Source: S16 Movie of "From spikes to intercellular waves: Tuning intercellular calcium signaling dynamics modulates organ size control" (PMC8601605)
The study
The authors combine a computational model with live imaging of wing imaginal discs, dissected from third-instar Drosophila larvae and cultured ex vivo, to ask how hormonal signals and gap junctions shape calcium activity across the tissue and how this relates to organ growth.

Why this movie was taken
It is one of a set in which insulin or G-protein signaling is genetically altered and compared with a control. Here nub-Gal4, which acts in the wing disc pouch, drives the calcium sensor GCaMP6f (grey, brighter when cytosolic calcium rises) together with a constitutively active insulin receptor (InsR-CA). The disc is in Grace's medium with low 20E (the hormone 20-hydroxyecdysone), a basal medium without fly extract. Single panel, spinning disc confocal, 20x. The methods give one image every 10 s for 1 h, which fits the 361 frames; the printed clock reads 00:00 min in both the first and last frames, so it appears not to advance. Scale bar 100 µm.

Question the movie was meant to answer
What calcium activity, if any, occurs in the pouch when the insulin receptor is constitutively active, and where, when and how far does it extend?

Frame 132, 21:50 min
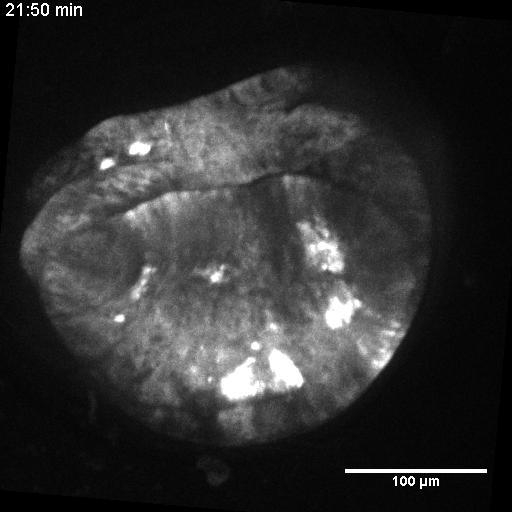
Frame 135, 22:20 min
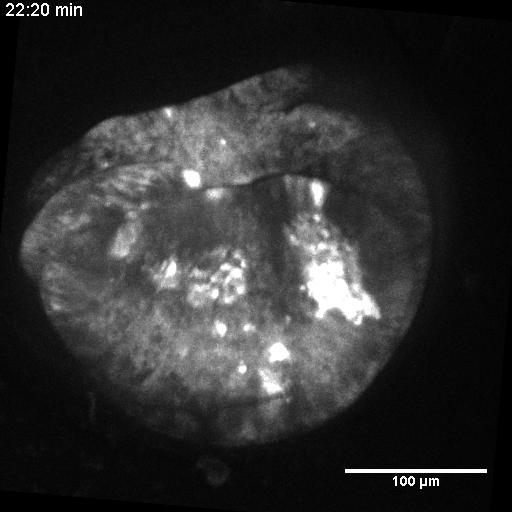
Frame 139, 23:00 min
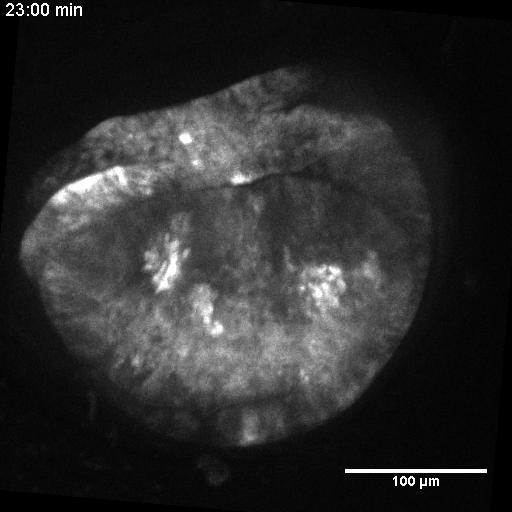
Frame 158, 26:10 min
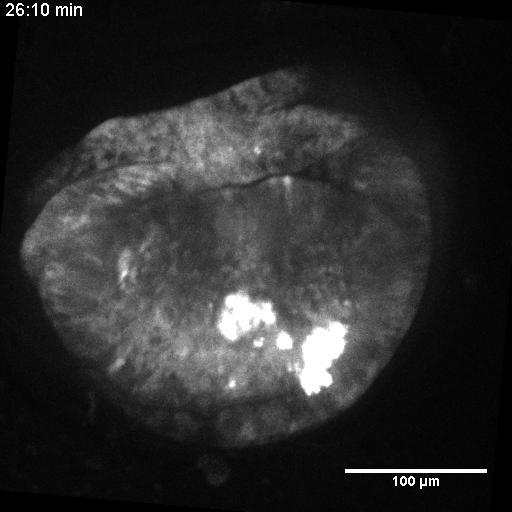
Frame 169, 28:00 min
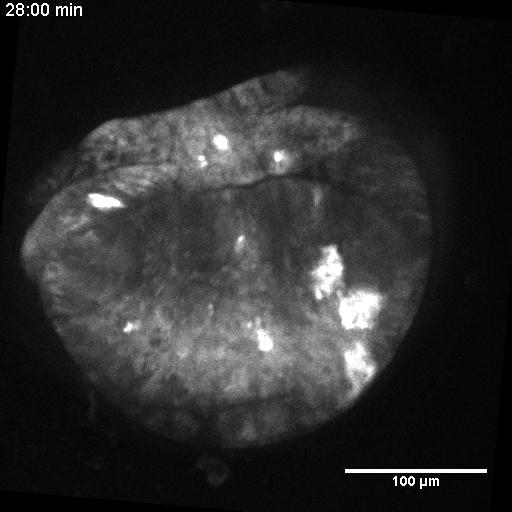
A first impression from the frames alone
Releases end in two opposite ways: shrinking back to a core, or clearing from behind as a travelling band or ring. Seen: the 22:20 band shrinks to a compact core by 23:00, and the 29:20 patch shrinks to a small remnant by 30:00. The 26:10 group instead becomes a narrow band about 75 µm long at 27:20, and the mid-pouch cells bright at 30:00 become a dark centre bordered by an active arc at 30:50. The notes explain each separately but not the coexistence. Established: a regenerative wave with refractory recovery tends to clear cells in the order they fired, while IP3 diffusing from a limited source can let edge cells, which receive least, recover first. Inference: the same pouch may switch between source-limited diffusion and regenerative relay within minutes, which would place it close to the threshold between the two.

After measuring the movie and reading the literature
Calcium releases do not end in opposite ways
In one insulin-stimulated fly wing disc, large calcium releases that seemed to end in two opposite ways differ only in degree: some switch off in the order they fired, others switch off almost together, and almost none shrinks back to where it began.

In a wing disc whose insulin receptor is always on, patches of calcium release spread over tens of micrometres and fade. The first reader saw two endings, shrinking to a core or leaving as a band or ring, and inferred two mechanisms.

The needed test is switch-on against switch-off time at each point, within single start sites. Its result first cuts against a neat story. Split into single sites, the two shrinking events show almost no relation (band 0.13 and 0.08, patch 0.08), so some of the order in whole events comes from joining neighbouring sites. One of 18 basins is negative, and in two others the start stayed bright late.

Still, the endings are not opposite. The shapes are real, yet 4 of 4 named events measured in a check are positive as wholes (+0.44 to +0.84), the two shrinking ones at 4 of 4 thresholds. At single sites 13 of 18 are clearly positive, and in 0 of 18 does switch-off come earlier with distance from the start, as retreat to a source requires. Synthetic retreat, blur and pulse diffusion all gave about -1, synthetic waves +1. When only a core is left, 4-5% of the first-firing tenth is bright against 18-22% of all points. Over the hour none of 10 (or 13) large events is negative.

What separates the events is degree. In the band and patch the offsets are more synchronous than the onsets; in most basins of the other groups cells clear in firing order. Small events have both signs (29 of 84 negative, 22 of 84 positive) and the relation rises with size, also in S2, S3 and S18. The published simulation, with one mechanism, gives both signs among its few small events. Blur or passive spread could each produce the small negative values, and my half-maximum control cannot tell them apart.

The cause is untested. The source paper reports spikes and local transients with active insulin receptor and already models them as tissue below its oscillation threshold; its figures for this genotype do not show switch-off order. Balaji et al. describe regenerative waves with fluctuating trailing edges, and the 2016 study treats limited bursts as failed waves. What is left is a descriptive gradation in one disc.

Limits: 10 s frames, about a third of the band and patch footprint saturated, overlapping start sites, one disc of this genotype, basin test not run on other movies.

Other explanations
1. Two opposite modes, diffusion collapse against relay, near threshold (about 10%). For: visible shrinking; near-zero r in band and patch basins against positive r elsewhere; one negative basin; two basins whose start stayed bright (72%, 98%); many negative small events (29 of 84). Against: collapse to a source should give r about -1 and switch-off earlier with distance; the distance relation occurs in 0 of 18 basins, and the first-firing tenth of band and patch is mostly dark when the core remains.

2. A continuum in which small or brief events are more diffusion-governed and larger ones more relayed (about 20%). For: r rises with size in the main movie, S2, S3 and S18, and duration falls with onset. Against: blur gives the same negative r at a fixed threshold. At own half-maximum only 9 of 83 small events stay below -0.3, but synthetic pulse diffusion also gives +0.42 by half-maximum, so that test does not exclude diffusion.

3. Joined start sites create the order (contributor, shown). Splitting lowers the band from 0.67 to 0.08-0.13 in its two main basins and the patch from 0.44 to 0.08.

4. Saturation or blur makes the cores (sole cause about 5%). 30-35% of the band and patch footprint saturates. The signs hold at thresholds below saturation, but pulse width and shape in saturated pixels are uncertain.

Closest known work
Nearest: PMC5317010 (Balaji 2017; passages opened): wing-disc waves are actively regenerated, trailing edges fluctuate, and confined spikes travel a short way out from their start in vivo. Same tissue and type of spread; differs in fly-extract oscillations, and no per-pixel onset-offset map in the passages read.

PMC4980486 (Nat Commun 2016; passages opened): bursts of up to about 50 cells under IP3R knockdown, read as waves that failed to propagate, with duration 44 s and wavefront-like speed. Differs in genotype.

PMC8601605 (source, opened): same movie, ICTs from initiator cells through near-threshold standby cells; no offset order.

Left as new: only the descriptive measurement, in one disc, that offset order at single sites ranges from firing order to nearly simultaneous.

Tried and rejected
My first wording, that all large releases obey one rule with first-on first-off, was too wide: the basin test shows near-zero order in the band and patch. Opposite order: rejected by whole-event timing and by distance from the start in 0 of 18 basins. Core as source: rejected for band and patch as wholes, not for two smaller basins. Frozen frames or drift: rejected. Saturation as sole cause: judged unlikely, not excluded for pulse width. Half-maximum timing as a decisive test: rejected, since synthetic pulse diffusion gives +0.42. Onset-linked events still merge the 28-34 min activity into one event, so its r (+0.87) is not used for a named event. Checks stopped on an indexing error; rerun as a check.

